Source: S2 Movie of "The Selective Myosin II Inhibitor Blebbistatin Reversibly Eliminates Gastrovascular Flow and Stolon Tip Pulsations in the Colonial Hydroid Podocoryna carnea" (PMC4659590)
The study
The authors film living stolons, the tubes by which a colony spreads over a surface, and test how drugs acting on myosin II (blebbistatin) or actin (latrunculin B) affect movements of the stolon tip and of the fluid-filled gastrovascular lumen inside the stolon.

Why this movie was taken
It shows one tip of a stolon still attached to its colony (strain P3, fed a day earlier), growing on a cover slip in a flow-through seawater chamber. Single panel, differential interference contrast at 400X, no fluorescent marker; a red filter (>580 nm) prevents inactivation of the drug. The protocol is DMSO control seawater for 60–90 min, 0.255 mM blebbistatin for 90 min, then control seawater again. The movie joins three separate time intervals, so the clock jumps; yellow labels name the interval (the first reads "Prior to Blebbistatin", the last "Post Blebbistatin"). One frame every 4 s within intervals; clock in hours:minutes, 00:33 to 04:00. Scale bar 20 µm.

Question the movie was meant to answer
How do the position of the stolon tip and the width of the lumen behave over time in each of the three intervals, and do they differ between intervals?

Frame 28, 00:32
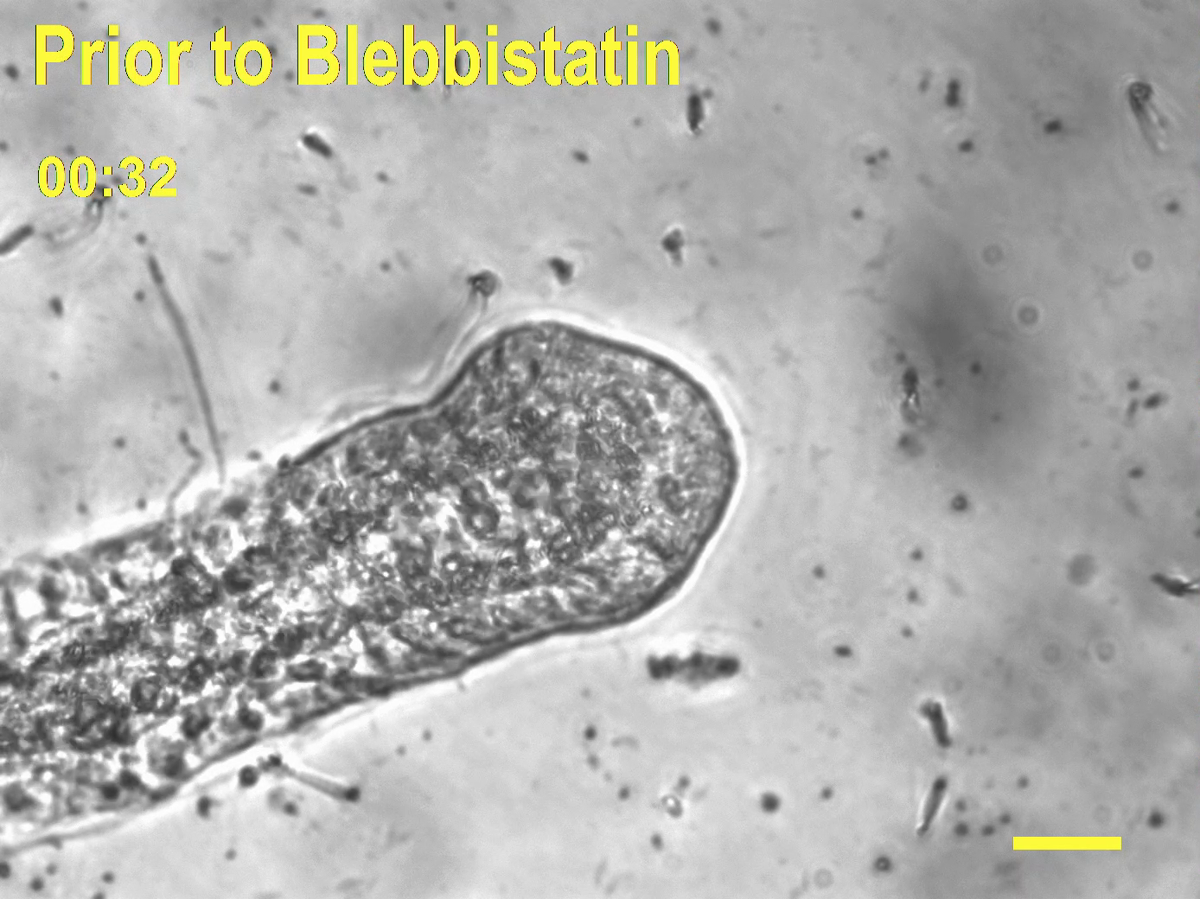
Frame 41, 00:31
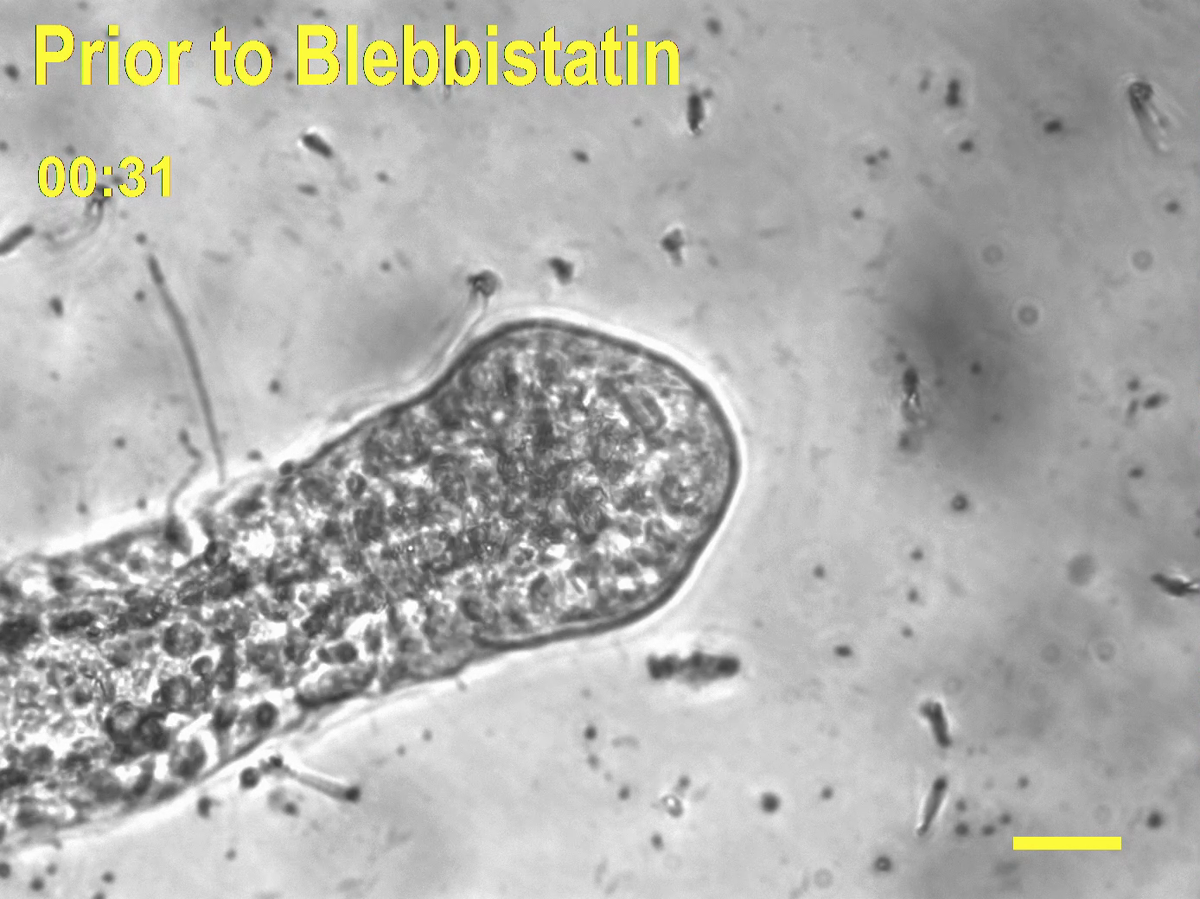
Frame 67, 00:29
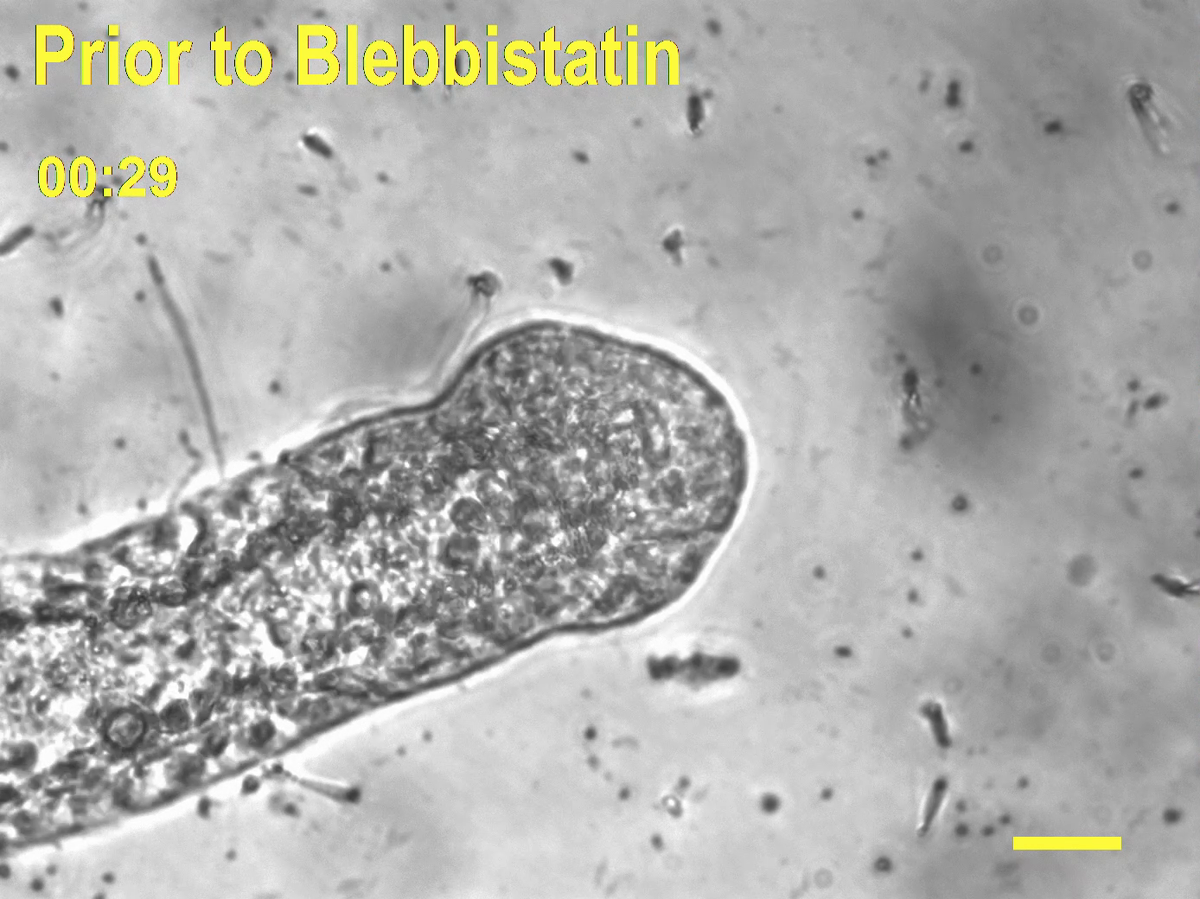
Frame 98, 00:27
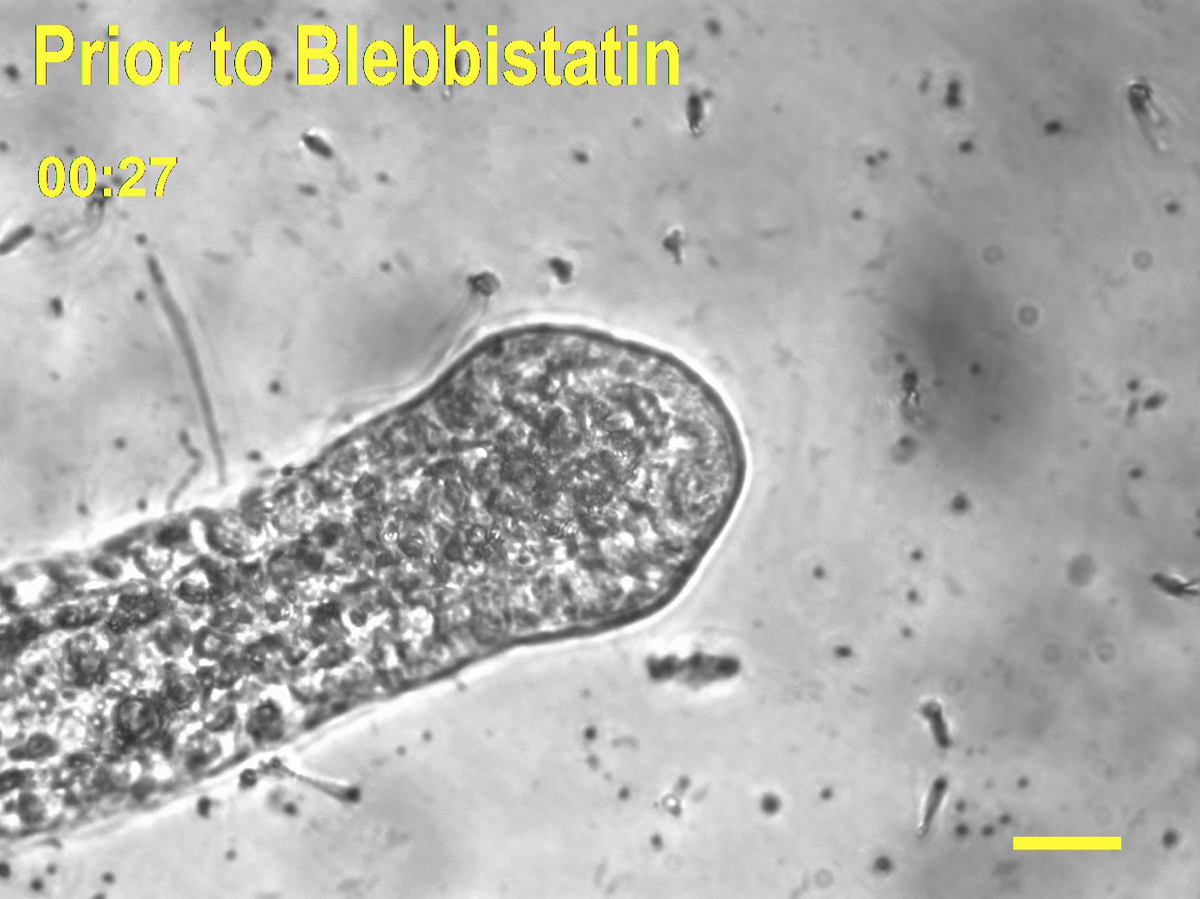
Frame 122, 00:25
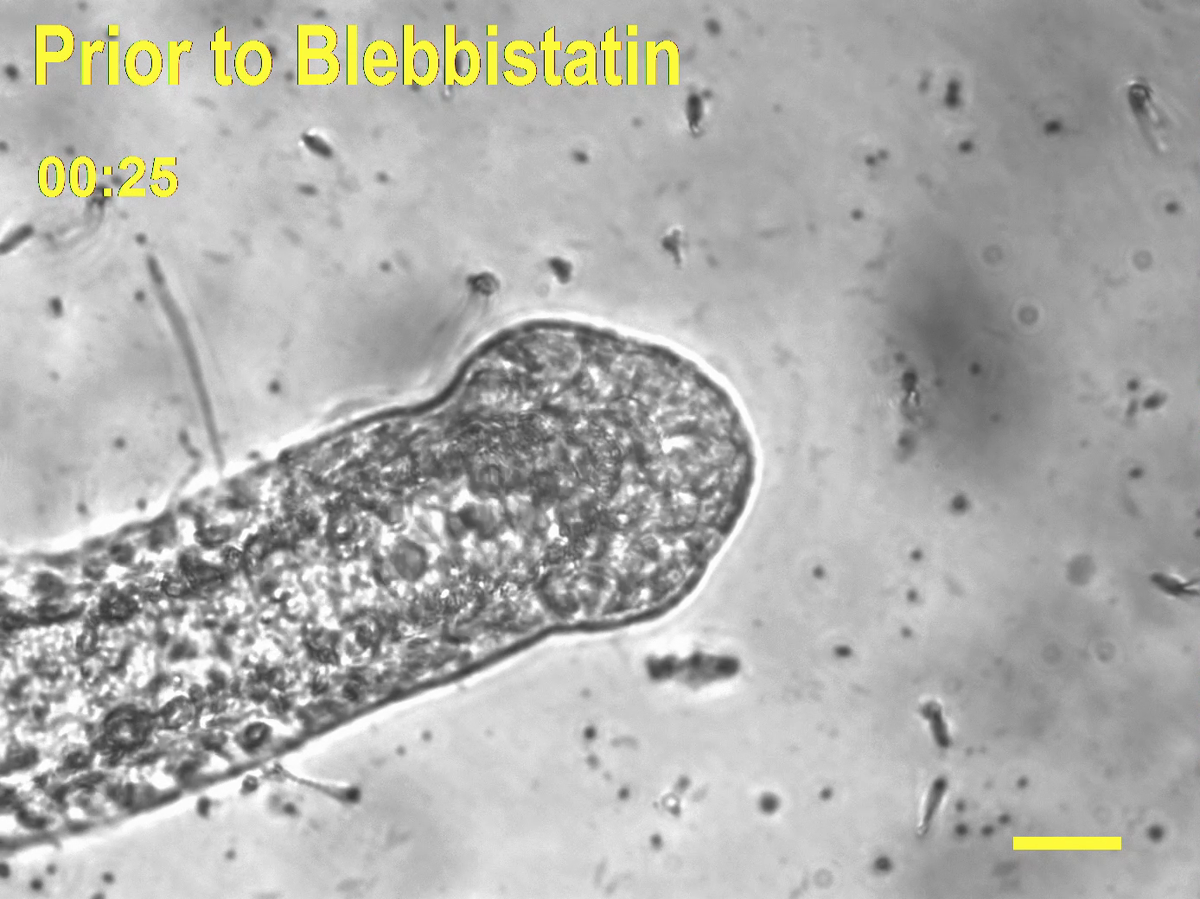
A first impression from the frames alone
Tip creeps forward while the lumen closes and withdraws around the start of reopening. In the strong pulses the apex gains about 1-2 µm while the endoderm closes the lumen, then withdraws about 6 µm around the start of refilling, and advances quickly once the channel is wide. If luminal pressure alone set tip position, the tip should fall back during emptying. The lag suggests a separate, delayed contraction (perhaps axial endodermal muscle or cap cells) or fluid and tissue squeezed tipward during closure. A small pulse between them had withdrawal with narrowing, so the lag is not fixed. Its sign depends on the true playback order.

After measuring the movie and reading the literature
Stolon tip and lumen do not always move together
In two strong pulses of one growing hydroid stolon, the tip crept forward while its fluid channel narrowed, was pulled back about 6 µm as the channel reopened from the colony side, and sprang forward when the refill reached the end; other withdrawals went with narrowing instead.

A hydroid stolon is a tube of tissue around a fluid channel. Colony fluid enters and leaves every few minutes while the tip rocks back and forth and slowly grows. The first reader noticed that the tip crept forward as the channel closed and pulled back as it began to refill.

That holds in 2 of 2 named pulses. The apex gained 2.0 and 3.7 µm in late closure, fell back 5.9 and 6.0 µm, then sprang forward 6.9 and 5.2 µm. Debris drift was at most 0.3 px. The backward clock is a countdown to drug addition, as in S3 and S4, and the dips line up with Fig 5B at 70-80 min, so playback is forward.

It is not the rule. Of five control withdrawals, three go with narrowing, including a large one at the film start; early closure also draws the tip back. In S4 all three withdrawals follow refilling and go with distal narrowing. Washout shows withdrawal during reopening in two of two pulses.

The lag depends on where width is read. Reopening travels from colony to tip, about ten frames later near the cap than 137 µm behind it. Correlation peaks at zero lag 25 µm behind the tip and nine frames at 137 µm, and near the cap tip and width move the same way in 77% of frames. The reader's refutation is thus largely met for withdrawal and fast advance. Late creep with narrowing, washout anti-phase, and an S4 tip that stays out with the channel shut are not explained by filling alone.

Tissue tracking suggests where the pull is. In three of three large control retractions, backward movement grew from shaft to cap; in the cleanest, tissue 115 µm behind the apex hardly moved while the last 60 µm went back about 7 µm. This favours shortening behind the cap, but the one washout retraction tracked was uniform. That muscle does it, and that refill triggers it, is untested: nothing here measures force or pressure. Squeezing of tissue tipward fits one closure of two.

The source paper plots both traces (Fig 5B, C) and calls the asynchrony long known. The nearest paper opened, PMC3743812, already places maximal retraction at the emptied lumen and expects the gastroderm to shorten. What is left as new is the timing against the refill wave in two pulses and the place of shortening in three retractions, all in one stolon. Older primary papers, not reachable, may contain it.

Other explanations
1. Mostly in-phase local filling near the cap, with width read too far back: 0.3. For: lag falls to 0 near the cap; same sign in 0.77 of frames 36 µm behind the tip; near the cap the lumen narrows or is flat in both strong withdrawals; 3 of 5 control and 3 of 3 S4 withdrawals with narrowing. Against: late creep with narrowing even 36 µm behind the tip (2 of 2), washout anti-phase (r -0.47 to -0.70 at 25-137... positions 0-540), S4 tip out with lumen shut.
2. Cap-cell (adherens-junction ring) contraction as main motor: 0.2. For: junctional F-actin at tips, slight narrowing near the cap. Against: the cap moved nearly as a block in the cleanest retraction (1 of 3 clean enough to judge).
3. Tissue or fluid squeezed tipward, for the creep only: 0.3. For: closure 1 (f28-50) shaft tissue moved 3-5 µm distally. Against: closure 2 (f96-110) it moved +2.3 to -1.6 µm, mostly about zero or backward (1 of 2). Growth plus recovery is an alternative.
4. Reversed playback: <0.03.
5. Drift, focus or splice artefact: <0.02 for the withdrawals.

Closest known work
PMC3743812 (opened at passages, not in full), nearest: axial fibres reach the tip, the gastroderm must shorten when the lumen empties, and maximal retraction occurs when the lumen has emptied (citing older work). Same: retraction bottoms with the distal lumen shut; shortening expected. Left as new: in 2 strong pulses the withdrawal starts only as the colony side begins to reopen, and the shortening is placed in the shaft behind the cap (3 retractions, one stolon).
PMC4659590 (source, opened): asynchrony already known; functional coupling proposed.
PMC4567339, PMC4582120, PMC4892489, PMC10512838: search openings only. The older primary pulsation papers were not reachable and may already show this.

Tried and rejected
Reversed playback: rejected (countdown clock, Fig 5B timing, growth). Debris similarity as a time arrow: inconclusive, three of four boxes favour forward, one reversed. Fixed lag: rejected. Correlation extremes at lags near ±20-25 are cycle wrap-around and ignored; S4 zero-lag correlations are weak (-0.22 to 0.15) and decide nothing. S4 wall-flow width failed because the band missed the tube; a coarse low-texture width replaced it, with blurred frames excluded. Washout upper ray jumped between edges, so the median was used. Width at 25 µm behind the tip was not measurable in the second pulse (amplitude 0.1 µm).

